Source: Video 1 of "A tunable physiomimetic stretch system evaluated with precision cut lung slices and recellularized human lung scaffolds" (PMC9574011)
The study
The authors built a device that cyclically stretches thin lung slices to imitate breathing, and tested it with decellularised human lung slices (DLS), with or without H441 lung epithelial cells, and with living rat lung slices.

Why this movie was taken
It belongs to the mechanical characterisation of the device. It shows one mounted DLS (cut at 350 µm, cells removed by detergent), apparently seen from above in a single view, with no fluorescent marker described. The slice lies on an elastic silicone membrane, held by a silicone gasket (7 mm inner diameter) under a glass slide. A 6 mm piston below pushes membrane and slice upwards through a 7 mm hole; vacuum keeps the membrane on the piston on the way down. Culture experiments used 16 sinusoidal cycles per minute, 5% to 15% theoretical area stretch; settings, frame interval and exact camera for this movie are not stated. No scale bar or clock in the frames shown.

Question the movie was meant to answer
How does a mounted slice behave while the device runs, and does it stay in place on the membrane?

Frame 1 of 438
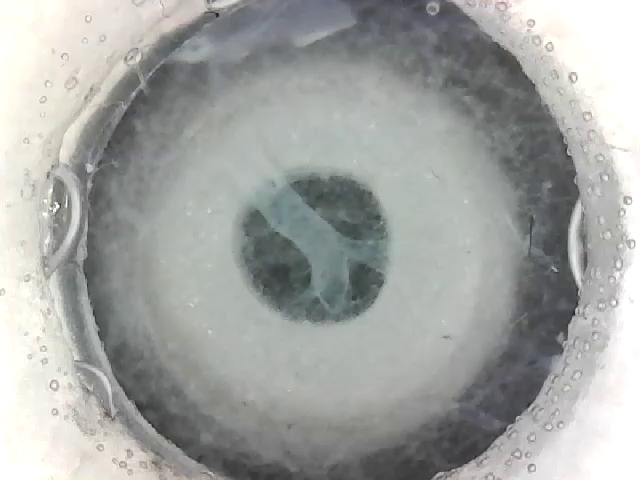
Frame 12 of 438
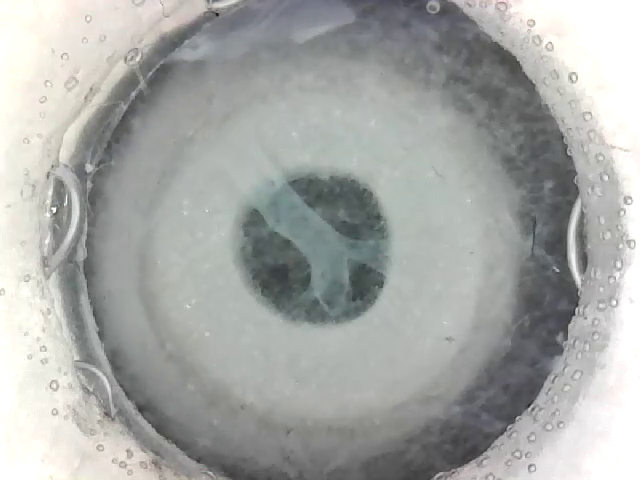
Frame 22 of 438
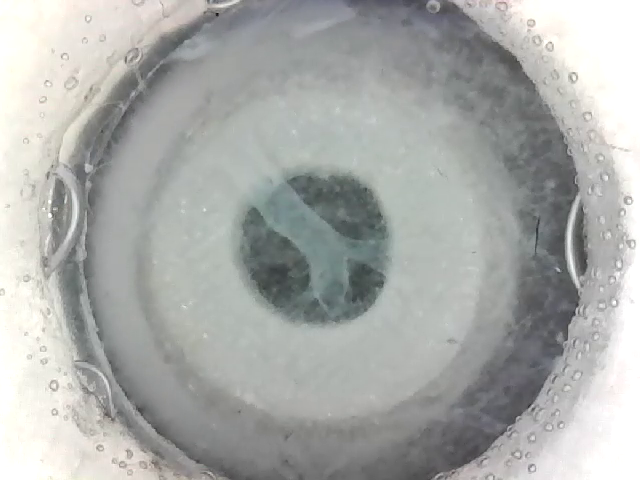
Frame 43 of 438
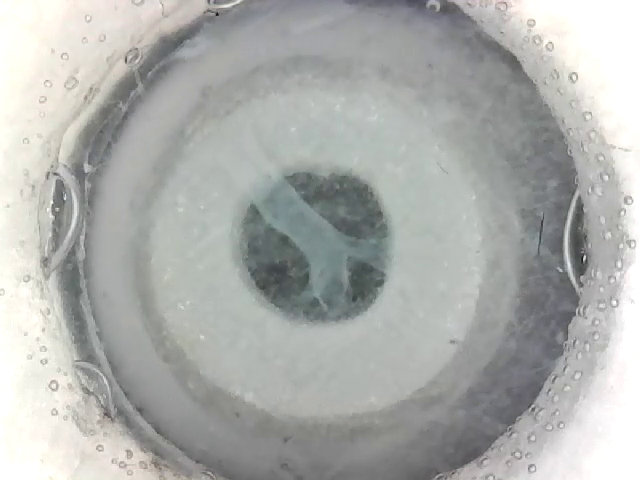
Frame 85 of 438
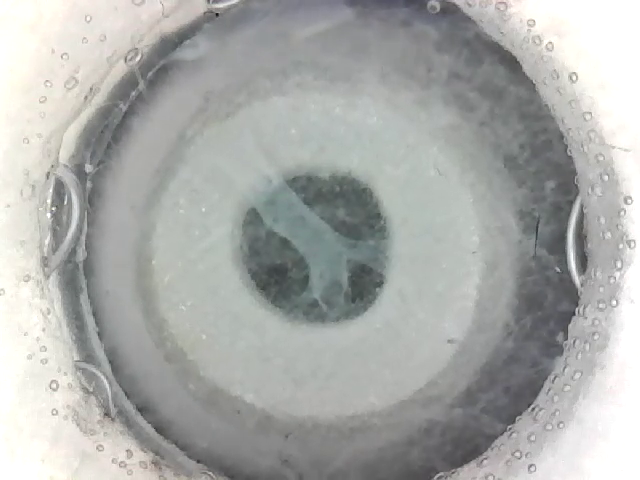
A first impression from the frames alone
Radial displacement peaks outside the pale disc, so one theoretical area stretch probably does not describe the whole slice. Seen, from tracking in the notes: at each peak, marks over the piston lie about 6.5% farther from the centre, marks just outside the bright ring on one side 8 to 9%, the dark line about 5% and the fleck beside the gasket about 2%. An evenly stretched sheet would give one percentage at every radius. Established: a clamped sheet must lose outward displacement toward its rim, and a sloping flank hides part of its stretch from above. Inference: the matrix is stretched more in an annulus near the piston edge, so seeded cells would feel position-dependent strain. The pattern repeats over four strokes, but few marks were available at the edge and they were not all on the same radius.

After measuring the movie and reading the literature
Stretched lung slice: extra motion on one side
Seen from above, a lung slice pushed up by a piston spreads about 6% in the middle and proportionally less towards its clamped rim on seven of eight sides, with one lower-left patch moving further, so the reported ring of extra stretch is not there.

No height data, second slice or bare-membrane view exists, so true surface strain and cause cannot be tested. What can be tested is motion seen from above.

The slice is a decellularised lung sheet on silicone, clamped at a 7 mm gasket and pushed up by a bevelled piston. I tracked texture and distinct marks from trough to peak. Over the piston the tissue spreads 5.6-5.8% along each axis in all six half-strokes, about 12% as area, in line with the paper's central calibration. Farther out the proportional motion falls: in 7 of 8 sectors it is lower just outside the inner zone (160-215 px) than over the piston (90-160 px), though some sectors hold only one or two marks. Synthetic uniform stretch gives one value at every radius.

The exception is lower-left. There 6 of 6 moving marks (5 distinct) travel at least 12 px outward, against 3 of 58 elsewhere. A circular field with a freely fitted centre still leaves +4.7 px there and at most 1.2 px in other sectors. The flecks repeat in 4 of 4 peaks and are visible by eye. So the first reader's 8-9% is nearly reproduced on one side (about 7.9%), and 5% for the right-hand line (4.7%), but these are positions on different sides, not one radial profile. A ring of extra stretch is not supported.

Against my reading: fixed piston texture showing through the slice lowers readings and occasionally creates false high ones; one top mark moves 13.8 px while neighbours move about 4; video compression disturbs pale areas. Local gradients in a check suggested a slope of strain across the piston top, but sector medians disagree, and I withdraw it.

Magnification is excluded by the stable piston hole; the hole's shift shows some tilt or parallax, which opposes the excess. Off-centre contact or mounting is my preferred cause, with local tissue properties a live rival; both are inference.

The paper already exempts the edges, explains that strain there is partly vertical, and measures only centrally. It expects homogeneity within the piston and plots no map. Uneven strain beyond an indenter is known for elastic membranes (PMC3953117). That one theoretical stretch does not describe the whole slice is therefore reasonable but expected; only a one-sided patch in one slice is new, and that may be mounting.

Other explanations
1. Full annulus of raised projected strain (first reader): about 5%. It needs the rim percentage to exceed the piston's at most angles; it does so in 1 of 8 sectors. Fixed-texture contamination lowers rim values but in simulation by about 0.5 points for moving marks, against an observed fall of 0.6-4 points. A high true strain on the slope, hidden from above, is untested, not excluded.
2. Wrong choice of centre creates the one-sided excess: about 10%. A freely fitted centre still leaves +4.7 px lower-left.
3. Perspective magnification: about 3%. Hole radius changes by about 0.5% or less.
4. Tilt or parallax: contributes. The shift of about 2.5 px is up and right, opposite to the excess, so correcting it enlarges the asymmetry. Differential tilt at the rim is untested.
5. Refraction at an uneven liquid surface near the rim: about 10%, untested there.
6. Tracker locking on piston texture or frozen compression blocks: real; it can lower values and make occasional false high ones, but the lower-left flecks are visible by eye in both frames.
7. Local tissue stiffness, thickness or a nearby airway: about 30%, not separable with one slice.

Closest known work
Nearest opened: PMC3953117 (passages). Same: strain is homogeneous inside an indenter and changes outside it; it cites Xie et al. 2012 (finite elements, not opened) for radial strain rising and circumferential strain falling beyond the indenter. Differs: elastomer membranes, axisymmetric, no lung matrix. Left as new: only the one-sided lower-left excess in one decellularised lung slice.
PMC7326018 (opened, passages): cyclically stretched lung slices on an indenter with near-equibiaxial strain, calibrated on the membrane; slices cored for viability tests to reduce edge effects from slicing and attachment.
PMC4605784 (opened, passages): uniform membrane strain; earlier designs without ball bearings had dry friction and less reproducible local strain. Membrane only.
PMC12889467 (opened, passages): lung-slice stretch preprint; no strain map in the passages found.
PMC3567360 (uniform stretch of lung slices): tried, not in the open collection.
PMC9574011: source paper.

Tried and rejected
My earlier reading of a strain gradient across the piston top (low above, high below) is withdrawn: the 90-160 px sector medians are similar around the circle, and the lower-left one is if anything low (4.4%, 2 marks). Subtracting the time-averaged image made real tracks unstable (46 of 2,088 points kept). Sector slopes from dense tracks scatter from 1.6 to 11% and were not relied on. A slope-corrected flank stretch of 28-35% assumes the paper's cap heights at 5% and 15%; the settings here are unstated, so it is illustration only. The pale rim's change from about 174 to 166 px was read as changing contact or focus. Five searches found no angle-resolved strain map for this device.

